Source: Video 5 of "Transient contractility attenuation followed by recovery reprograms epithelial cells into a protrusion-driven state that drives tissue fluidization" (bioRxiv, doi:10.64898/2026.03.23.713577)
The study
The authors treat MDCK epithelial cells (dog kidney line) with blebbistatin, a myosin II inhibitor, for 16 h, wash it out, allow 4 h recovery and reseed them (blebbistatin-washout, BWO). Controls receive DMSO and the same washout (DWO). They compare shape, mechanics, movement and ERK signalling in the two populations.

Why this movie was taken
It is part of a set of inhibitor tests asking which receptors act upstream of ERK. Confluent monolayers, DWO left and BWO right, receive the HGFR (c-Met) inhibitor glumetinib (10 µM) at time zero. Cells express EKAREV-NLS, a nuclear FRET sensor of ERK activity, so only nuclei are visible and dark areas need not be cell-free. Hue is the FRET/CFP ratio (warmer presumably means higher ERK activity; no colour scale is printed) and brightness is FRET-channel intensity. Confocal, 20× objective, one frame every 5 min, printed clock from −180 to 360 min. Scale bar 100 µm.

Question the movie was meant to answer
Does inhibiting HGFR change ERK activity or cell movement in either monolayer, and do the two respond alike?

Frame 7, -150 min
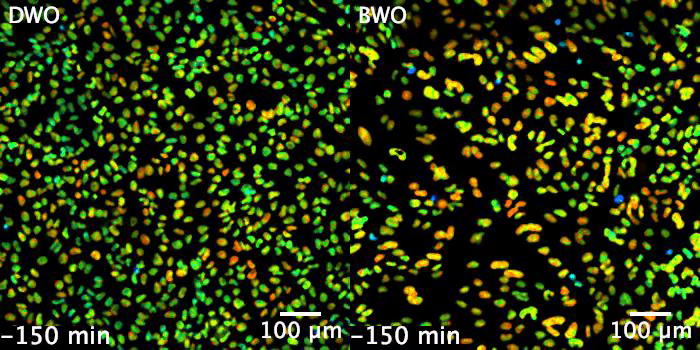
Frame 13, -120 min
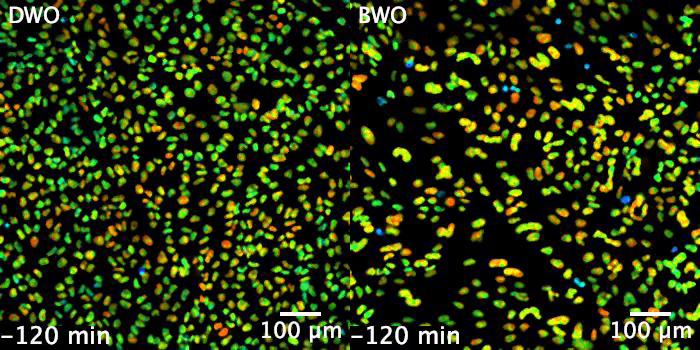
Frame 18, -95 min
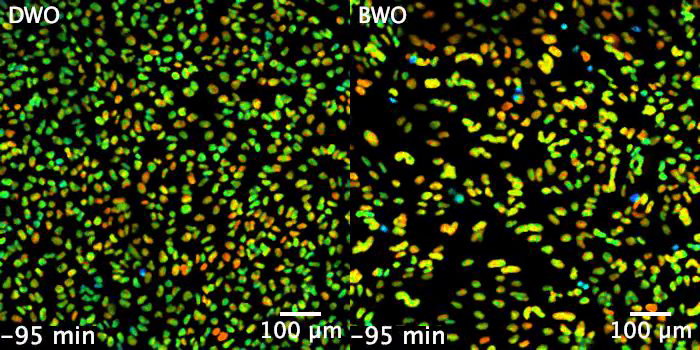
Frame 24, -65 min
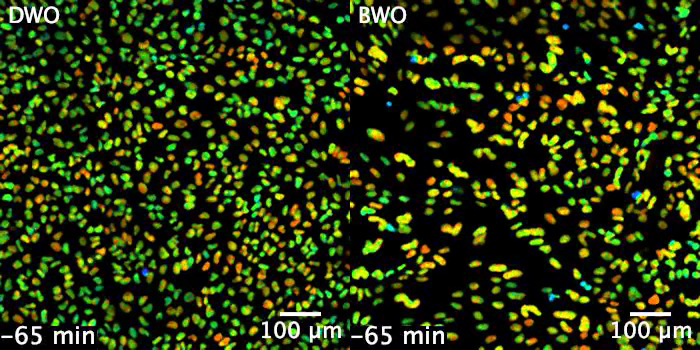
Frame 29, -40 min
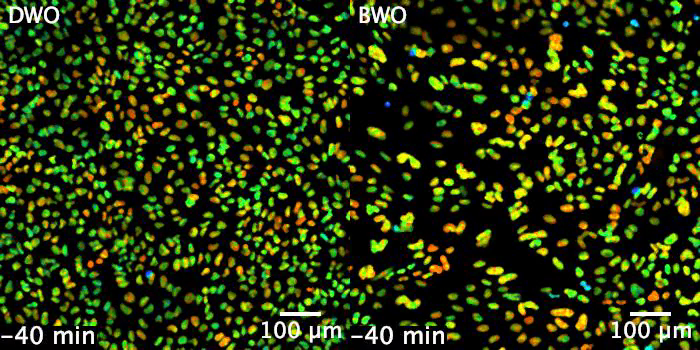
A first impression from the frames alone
One washout nucleus hollows, refills, bends, comes apart into two bodies and later regroups, with no sign of envelope breakdown. Seen: following position and neighbours across the contact sheets, the nucleus with the dark core at about -170 to -145 min appears to be the same one that becomes a bent, two-lobed body by -40 min, separates into two bodies around -5 to 20 min, and sits in a touching, clover-like group with a small hole by about 80-110 min. The sensor stays in sharp nuclear outlines in the sampled frames. Known: in mitosis an NLS sensor disperses when the envelope breaks down. Inference: either two nuclei of one cell slide over and apart, or a lobed nucleus undergoes amitosis-like fission. The second would be a route by which cells reorganise polyploid nuclei after myosin inhibition. The notes treated these events separately.

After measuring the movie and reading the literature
Two washout nuclei part and regroup
One large bent nuclear body in the drug-washout sheet briefly shows a dark hole, comes apart into two nearly equal bodies and later regroups; a control pair in another movie shows that two separate nuclei can look like one seamless body here, so splitting of a single nucleus is not shown.

First, what cannot be tested. The movie shows nuclei only, in one saturated plane, so it cannot show whether the two bodies share a cell or a nuclear envelope. I also found no mitosis to prove that envelope breakdown would be visible, so "no envelope breakdown" remains an observation on lobe brightness, not a demonstrated absence.

What is seen, in one body: it is solid in frames 1-2, has a black hole in frames 3-8, is a solid horseshoe by frame 10, stretches into two lobes, is cut between frames 31 and 36, stands as two spaced ovals in 41-49 and touches again from 52 to the end. The clover group also includes dim neighbouring nuclei, which the first reader did not separate.

The fission reading depends on the body being one nucleus at the start. The cleanest control is a pair in the Video 6 washout sheet. Its two nuclei are clearly apart in frames 11-22, with a linking brightness of 7-23 of 255; by frames 31-39 they look like a single body at 217-255, the same as the target at frame 1, 243. One clean pair is a small control, but it is enough to show that a seamless look does not mean one nucleus here. In all, 3 of 14 large-body splits displayed are clear part-and-regroup cases, in the main movie and in 1 of 3 others opened. The paper plots 5.11% multinucleated washout cells against 0.05% in controls and shows paired and C-shaped nuclei, and blebbistatin is known to make binucleate cells. I put two nuclei from the start at about 80%.

Three measurements weaken the finer claim. Ordinary neighbours also stay close for hours (25 of 66 control pairs, 4 of 13 washout pairs), so two adjacent cells remain a real option, about 30%. The target grows only 1.13-fold while still joined, and 2 of 10 large reference nuclei do as much. Automatic split counts do not distinguish the sheets, so no washout-specific rate is claimed.

The hole remains unexplained. About half the in-plane signal leaves and returns while neighbours keep theirs, at the junction of the lobes. A vacuole or tilting nuclei would fit; neither was tested, and this is one case.

The neck was cut before the inhibitor jump at frame 36-37, so the event says nothing about HGFR. Fission stays possible at about 13%; a z-stack with lamin and membrane labels would settle it. The finding adds a short time course to multinucleation the authors already report.

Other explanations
1. Amitosis-like fission of one lobed nucleus (about 14%). For: no seam in frames 1-2 and 10-17; neck 3-4 px wide in frames 28-31, then cut; area growth not decisive. Against: the missing seam is reproduced by a known-separate pair; the target regroups. Not excluded; needs lamin label and z-stack.
2. Nuclei of two neighbouring cells (about 30%, inside the best explanation). For: ordinary neighbours touch, part and stay close. Against: matched size and brightness only.
3. Mitosis or telophase (about 2%). Against: no dispersal or condensation seen in frames 1-50, but no positive control.
4. Focus or display artefact for the hole (about 4%, hole only). Field-wide cause unlikely: neighbours in the crop do not darken in frames 3-8 and global frame difference is flat. Local height change stays possible.
5. Track swap: excluded by viewing every frame to 72.

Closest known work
Nearest opened, PMC554097 (passages read): blebbistatin makes binucleate human fibroblasts by failed cytokinesis. Same: drug and paired nuclei. Differs: fibroblasts; motion of the paired nuclei not described in the passages read.
PMC10848534 (passages read): moving stem-cell nuclei become lobed, with lobes in different z-planes, and can form two nuclei joined by a bridge without cell fusion. Same: lobed and two-body shapes in interphase. Differs: neural induction, 3D confocal; regrouping not seen in the passages read.
PMC10858565 (passages read): amitosis-like binary fission in malignant cultures; differs in that whole cells divide.
PMC11394378 (abstract only): amitosis by nuclear budding and bursting in polyploid human cells.
PMC2669054 (abstract only): live video of multinucleation in sarcoma cells.
Left as new: only the time course of parting and regrouping in blebbistatin-washout MDCK (3 clear cases) and one hole that precedes it. Search was limited to titles and abstracts.

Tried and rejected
Results that went against my reading: pair persistence does not separate the target from ordinary neighbours (25/66 DWO, 4/13 BWO), so I lowered the one-cell estimate from 65% to 50%; area growth while joined is within reach of large reference nuclei, so it is no longer used as strong support; the automatic split count is as high or higher in DWO in several movies.
Integrated intensity as DNA or volume proxy: rejected, saturated and half the signal leaves the plane.
Seam test on the target's late frames 98-109: failed, tracking took in a third nucleus. Earlier hand-placed values for frames 86-109 in a check are not used. The main (468,58) pair also takes in a neighbour at frames 3-13 and 30-52, so it is not used as a clean seam control.
First tracking seed fell on background, redone.
Dark pockets lasting at least 3 frames occur in both sheets (main DWO 5, BWO 6; Video 6 DWO 8, BWO 6; Video 7 DWO 1, BWO 3); many are rings of separate nuclei; a few look like a pocket in or beside one nucleus.
Mitosis control: none found twice.

